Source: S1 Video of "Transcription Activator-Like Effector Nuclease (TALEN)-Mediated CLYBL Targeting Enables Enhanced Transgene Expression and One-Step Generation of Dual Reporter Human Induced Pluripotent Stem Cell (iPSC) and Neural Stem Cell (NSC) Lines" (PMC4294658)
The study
The authors use TALENs to insert reporter genes at two genomic sites, AAVS1 (in PPP1R12C, chromosome 19) and CLYBL (chromosome 13), in human induced pluripotent stem cells (iPSCs) and neural stem cells, and test reporter expression, differentiation and effects on other genes.

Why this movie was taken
It is part of testing the dual-targeted iPSC line NCRM5-AS1Tom-C13GFP clone 1 after directed differentiation in vitro towards cardiomyocytes. The line carries CAG promoter-driven tdTomato at AAVS1 and CAG-driven copGFP at CLYBL. This movie is a single panel showing the tdTomato channel (red); copGFP is in a companion movie. tdTomato is a constitutive reporter here, not a calcium or voltage sensor. No labels, clock or scale bar are printed; frame interval, magnification and day of differentiation are not stated in the text available.

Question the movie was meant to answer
After differentiation towards cardiomyocytes, is the tdTomato reporter expressed, how is its signal distributed, and what do the cells do during the recording?

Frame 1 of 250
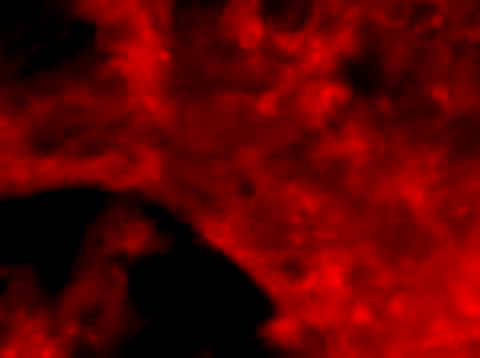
These cells descend from an iPSC line with CAG-driven tdTomato at AAVS1, inside PPP1R12C, taken through differentiation towards cardiomyocytes. Transgenes are often silenced as chromatin is remodelled during differentiation, so the first test is whether this safe-harbor site stays open. The second is whether the cells work as heart muscle. In cardiomyocytes generally, spontaneous depolarisation opens L-type calcium channels, the sarcoplasmic reticulum releases more calcium, and sarcomeres shorten; gap junctions spread the beat, so a coupled sheet contracts together. tdTomato senses none of this. It fills the cells and can reveal contraction only by moving with them.

At this moment the culture is a dense, multilayered tissue in which tdTomato is present almost everywhere, so the promoter has remained active in most of the descendants, or at least recently enough for this stable protein to persist. The tissue ends in a smooth, arched margin around a cell-free gap, which suggests a sheet under tension, and a dimmer strand of cells reaches into the gap. Brighter clumps and ridges probably reflect thicker tissue as well as cell-to-cell differences in expression; blur from out-of-focus layers prevents separating them. Small dim patches could be thin areas, holes or weakly expressing cells. One frame cannot show beating, and tdTomato alone does not identify cardiomyocytes.

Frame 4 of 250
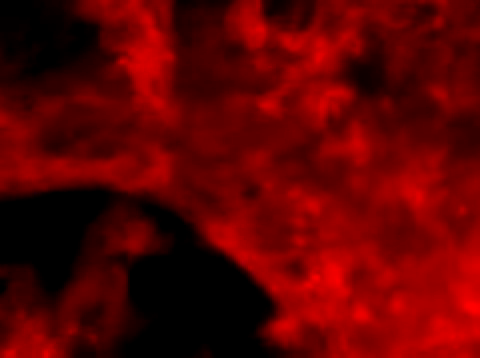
The tissue is starting to contract, and its parts do not start together. The dense mass on the far side of the gap shifts first, by frame 2, away from the centre of the tissue and roughly at right angles to what follows. The tissue along the arched margin is still at rest then; from frame 3 the bright column and the end of the marginal ridge are drawn toward the main mass, and the small dim hole travels nearly as far. By this frame the mass has already reversed its own shift. The strand in the gap scarcely moves, so this is not a drift of the whole dish; it also suggests that the strand is weakly coupled to the moving sheet or anchored separately.

The inward pull fades toward the main mass, so the tissue in between must be compressed, tilted or folded. Cardiomyocytes shortening there could draw their neighbours in, including cells that are not contracting themselves. The early shift of the mass suggests that other cells, perhaps beyond the field, pull slightly sooner. tdTomato is carried along without an overall change in brightness, as expected of a constitutive label. Only recoil and repetition would establish beating.

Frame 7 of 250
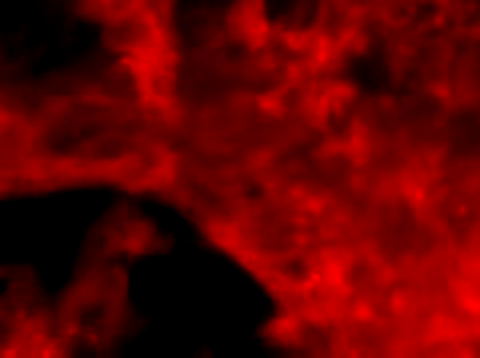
The sheet keeps shortening and then slows, as if the contraction is nearing its peak. The bright column and the end of the marginal ridge advance a little farther toward the main mass, mostly early in the interval, and then almost hold their place. The small hole follows in the same direction and over nearly the same distance as the column, so the pull is strong well inside the tissue beside the margin. The dense mass beyond the gap has meanwhile swung back past its starting place, toward the centre of the tissue, so it too is under load. The strand in the gap hardly moves.

In beating cardiomyocytes generally, shortening slows as calcium uptake and extrusion lower cytosolic calcium and cross-bridge force comes into balance with the elastic load of stretched cells and matrix. The same balance probably holds the sheet here, although tdTomato cannot report the calcium. A pause alone could also follow from slow, non-muscle tension, and the frame interval is unknown. The sheet has not yet visibly recoiled, so relaxation and rhythmic beating remain to be shown.

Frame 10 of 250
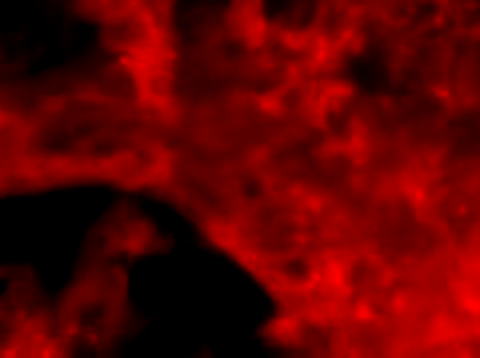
The sheet holds its shortened position briefly and then begins to give way, the first sign of recoil. The bright column and the end of the marginal ridge stay put at first, then slip a short distance back, away from the main mass. The small hole shifts back with them, while the strand in the gap remains still.

This reversal favours a contraction that is releasing over slow, one-way tissue tension. In cardiomyocytes generally, SERCA and the sodium-calcium exchanger remove cytosolic calcium, cross-bridges detach, and stretched titin, matrix and neighbouring cells restore length. Those steps probably underlie the release here, but tdTomato cannot show them.

The small holes and a bright spot on the column also become crisper, so the tissue is probably moving through the focal plane as well as sideways; sharper spots need not mean more tdTomato. Recovery is only partial, and a second cycle is still needed to show beating.

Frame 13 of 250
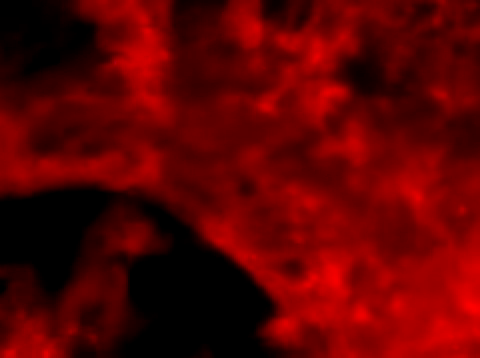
The sheet relaxes most of the way and then settles, completing the release that had only begun in the last note. The bright column and the end of the marginal ridge slip back away from the main mass, fastest at first, then slowing until they barely move by the end of the interval. The small hole and the large dim patch deeper in the tissue follow by smaller amounts, so the same strain gradient unwinds in reverse. The dense mass beyond the gap goes back more slowly and is still moving when the column has almost stopped. The strand in the gap stays close to its place.

A fast start that tapers off is what elastic recoil against a viscous load would give: as cross-bridges let go, stretched matrix, titin and neighbouring cells probably pull the tissue back until little stored tension remains. The margin may therefore be resting between beats, while the mass is either finishing a later relaxation or beginning to be pulled again. Contraction plus relaxation now makes a beat-like cycle likely, but rhythm needs a second shortening. tdTomato stays similarly bright, and the spot on the column blurs again, consistent with movement through focus.

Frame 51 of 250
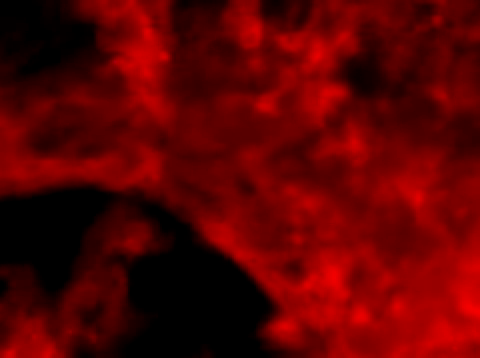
The sheet is beating: it shortens and relaxes again, supplying the repetition that the first contraction lacked. In the latest cycle, which takes about a dozen frames, the bright column and marginal ridge are drawn toward the main mass within about three frames, hold briefly, then slip back and settle. The strand stays put again, so the same region carries the load and the motion is not drift of the dish.

Rhythmic shortening strongly favours functional cardiomyocytes over slow, non-muscle tension. No pacing is described; in iPSC-derived cardiomyocytes generally, weak inward-rectifier current, HCN channels and calcium cycling allow spontaneous firing, which probably drives this beat. Neither pacemaker site nor rate can be read here.

At rest, the tissue looks almost as it did at frame 13, so repeated beats leave little lasting deformation. tdTomato remains similarly bright and widespread: the reporter persists in tissue that contracts, although cells being passively pulled may carry it too.

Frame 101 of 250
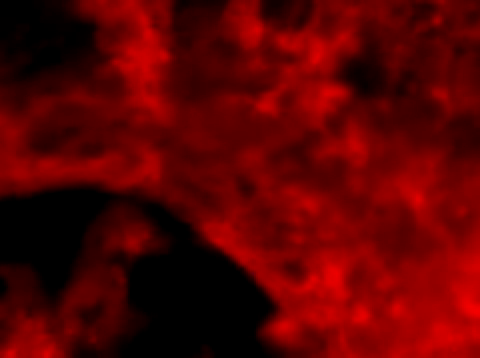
The sheet keeps its beat and its resting shape, so the contracting cells show no obvious fatigue or lasting contracture over this interval. In the latest cycle the bright column and the end of the marginal ridge again move toward the main mass within about three frames, hold for about three, then return over three to four. Release is therefore only slightly slower than shortening, and the hold in between probably reflects cross-bridges staying engaged until calcium falls. The cells probably refill their calcium stores between beats, though tdTomato cannot show that.

The dim oval patch beside the column, on the side away from the main mass, travels farthest, half as far again as the ridge end and almost twice as far as the upper column, and tissue from outside the field is drawn in behind it. Travel adds up with distance from the main mass, so shortening is spread along the sheet, with some between the patch and the column and more between the column and the mass. The patch's own cells could be passive or contracting against a load.

tdTomato remains widespread without clear loss, so reporter expression is compatible with repeated contraction.

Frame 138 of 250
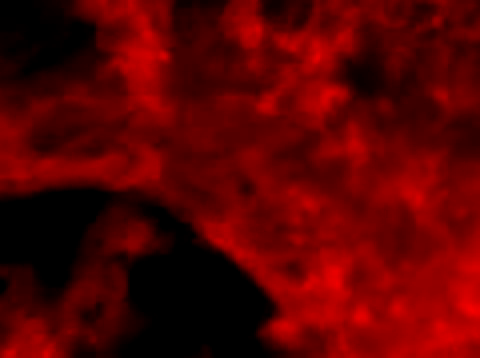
The beating tissue is in a steady state: its cells still complete a cycle in about a dozen frames, as at frame 51, and return to nearly the same resting shape as at frame 101. The beats show no sign of slowing, weakening or progressive tearing. In coupled iPSC-derived cardiomyocytes generally, a dominant pacemaker group sets such a rhythm through gap junctions. That probably applies here, but its location is not visible. The dense mass beyond the gap again shifts a frame or two before the margin is pulled, so the regions keep a fixed order. That order is mechanical and need not be the electrical one: in other iPSC-cardiomyocyte sheets, contraction began at several sites although excitation spread from one region [PMC7511828].

In the latest beat, the column and marginal ridge shorten toward the main mass over about three frames, hold for nearly as long, and make most of their return in three to four. The hold again fits cross-bridges that stay engaged until calcium falls.

tdTomato remains similarly bright, but such a long-lived protein cannot show whether CAG is being transcribed during this recording.

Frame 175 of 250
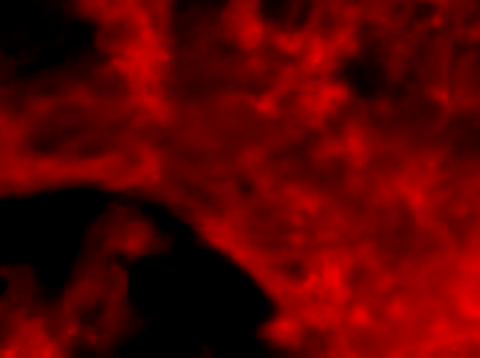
The tissue keeps the same beat and resting shape, so this interval brings no visible change in contractile state. In the latest cycle the column and ridge shorten within about three frames, hold for two or three, and are nearly back at rest about four frames later, close to the frame-138 timing.

The cells also seem to repeat the same mechanical path. As at frame 10, a small spot and the lower end of the column sharpen while the sheet is shortened and soften as it relaxes, probably because contraction again tilts or lifts the tissue through focus. Such repeatability suggests that the same cells are recruited each time and pull against the same elastic load. In cardiac tissue generally, gap junctions keep recruitment consistent, but this movie cannot show electrical spread. All beats in this interval reach the same excursion at the same spacing.

tdTomato stays widespread, with no obvious loss of labelled cells. Its signal has slipped by about 5% since the start, evenly in thick and thin tissue, which fits slow photobleaching better than cells switching the reporter off.

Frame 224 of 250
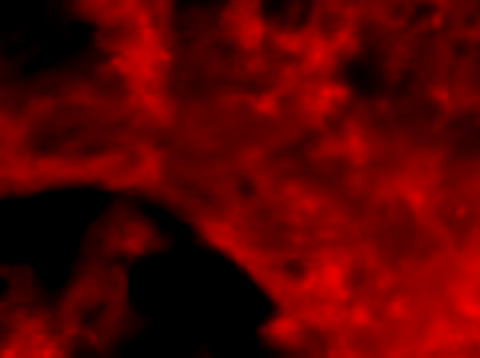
The tissue is still in the same steady beating state, with no visible rundown. The latest cycle takes about a dozen frames: the column and marginal ridge move toward the main mass over about three frames, hold for three or four, make most of their return in the next two or three, then settle close to their frame-175 positions.

Full relaxation after every sampled beat suggests that the cells still have enough ATP both to detach myosin and to pump calcium back out of the cytosol, since a shortage would be expected to leave residual tension. tdTomato reports neither process.

A dim pit appears in the lower column while the tissue is shortened and disappears on release. The column is therefore probably folding or tilting as well as being carried along, rather than losing and regaining reporter.

tdTomato remains widespread, but cardiomyocytes and passively pulled neighbours still cannot be separated.

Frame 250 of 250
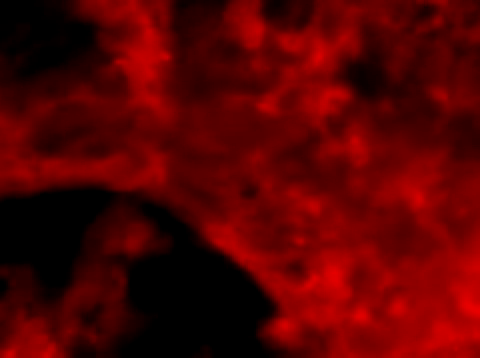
The tissue is starting another beat as the recording ends. In the cycle before it, the column and the end of the marginal ridge moved toward the main mass by frame 241, held until about frame 243 or 244, and were back near their frame-224 resting position by frame 247. They rested for only two or three frames, during which the dense mass beyond the gap was already shifting, from about frame 248. At frame 250 the column, ridge and small hole have begun moving inward again, while the strand hardly moves. The offset from frame 224 is therefore early contraction, not drift or incomplete relaxation.

This restart, about 12 frames after the same phase of the previous beat, fits a stable pacemaker. In iPSC-derived cardiomyocytes generally, membrane currents and calcium cycling bring the cells back to threshold during such a rest, probably here too. The lead of the mass is either an early pull by other cells or its own late recoil.

tdTomato therefore remains widespread but uneven in rhythmically contracting tissue. Its persistence supports continued expression from AAVS1 after differentiation, without showing current transcription, the fraction that are cardiomyocytes, or their electrical activity.

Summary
In cardiomyocytes generally, spontaneous depolarisation triggers calcium release, cross-bridges shorten the sarcomeres, and calcium removal lets elastic tissue recoil. Gap junctions synchronise neighbours. tdTomato reports none of these steps; it fills the cells and moves with them.

The labelled tissue already expressed tdTomato at frame 1. The dense mass beyond the gap shifted at frame 2, the margin shortened from frame 3, held, began releasing near frame 10 and had mostly relaxed by frame 13. Tracking shows 20 complete cycles 12.3 frames apart, with the column displaced for about seven frames each time. A further beat was starting at frame 250. The tissue outside the column travelled farthest, the column and ridge less. The main mass made a smaller swing in a different direction, roughly at right angles to the column's pull, and in each cycle it began to move a frame or two before the column. The strand in the gap barely moved, so contraction was regional rather than drift. Resting shape and excursion repeated each time, with no fatigue or contracture. tdTomato dimmed evenly by about 7%, probably photobleaching. An intrinsic pacemaker probably sets the rhythm. Without the frame interval, the rate in beats per minute is unknown.

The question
Partly. Expression is clear: tdTomato is present from frame 1 to frame 250, so the reporter persists after differentiation. Silencing of other AAVS1 transgenes has been reported in iPSC-derived cardiomyocytes [PMC7401084, PMC10876724], so persistence was not guaranteed. Its distribution is widespread but uneven. The companion copGFP movie appears to show the same field with a closely matching pattern, so most unevenness probably comes from tissue thickness, focus or features shared by both reporters rather than from AAVS1 alone. The behaviour is also clear: the tissue beats rhythmically throughout. Rhythmic beating strongly supports functional cardiomyocytes. The movie cannot show what fraction of cells are cardiomyocytes, which labelled cells contract, or whether CAG is transcribed now, because tdTomato is long-lived. It also cannot verify correct AAVS1 insertion.

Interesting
1. Beat spacing varies by only a few tenths of a frame across the recording. One dominant pacemaker may drive coupled cells. Regularity is clear, the cause uncertain. Faster calcium or voltage imaging, with HCN or gap-junction block, could locate the pacemaker and test its coupling.

2. The strand carries tdTomato but moves about a tenth as far as the column or less, which could be passive tugging. It may contain non-cardiomyocytes, or cardiomyocytes that are uncoupled or firmly anchored. Its near-stillness is fairly certain, its identity unknown. Staining for cardiac troponin T and connexin 43, plus calcium imaging, would separate these. Labelled non-muscle cells would show that expression is not restricted to cardiomyocytes.

3. Regions move in a repeated order: the dense mass shifts first, the column side is then pulled in, and during the hold the marginal ridge creeps sideways into the tissue before recoiling. The order is clear; its cause is not. Excitation may arrive from the mass or beyond the field, cells may differ in contraction time, or the early shift may be late recoil. In other iPSC-cardiomyocyte sheets, contraction order did not simply follow electrical spread [PMC7511828]. Calcium or voltage imaging with traction-force mapping over a wider field could distinguish these.

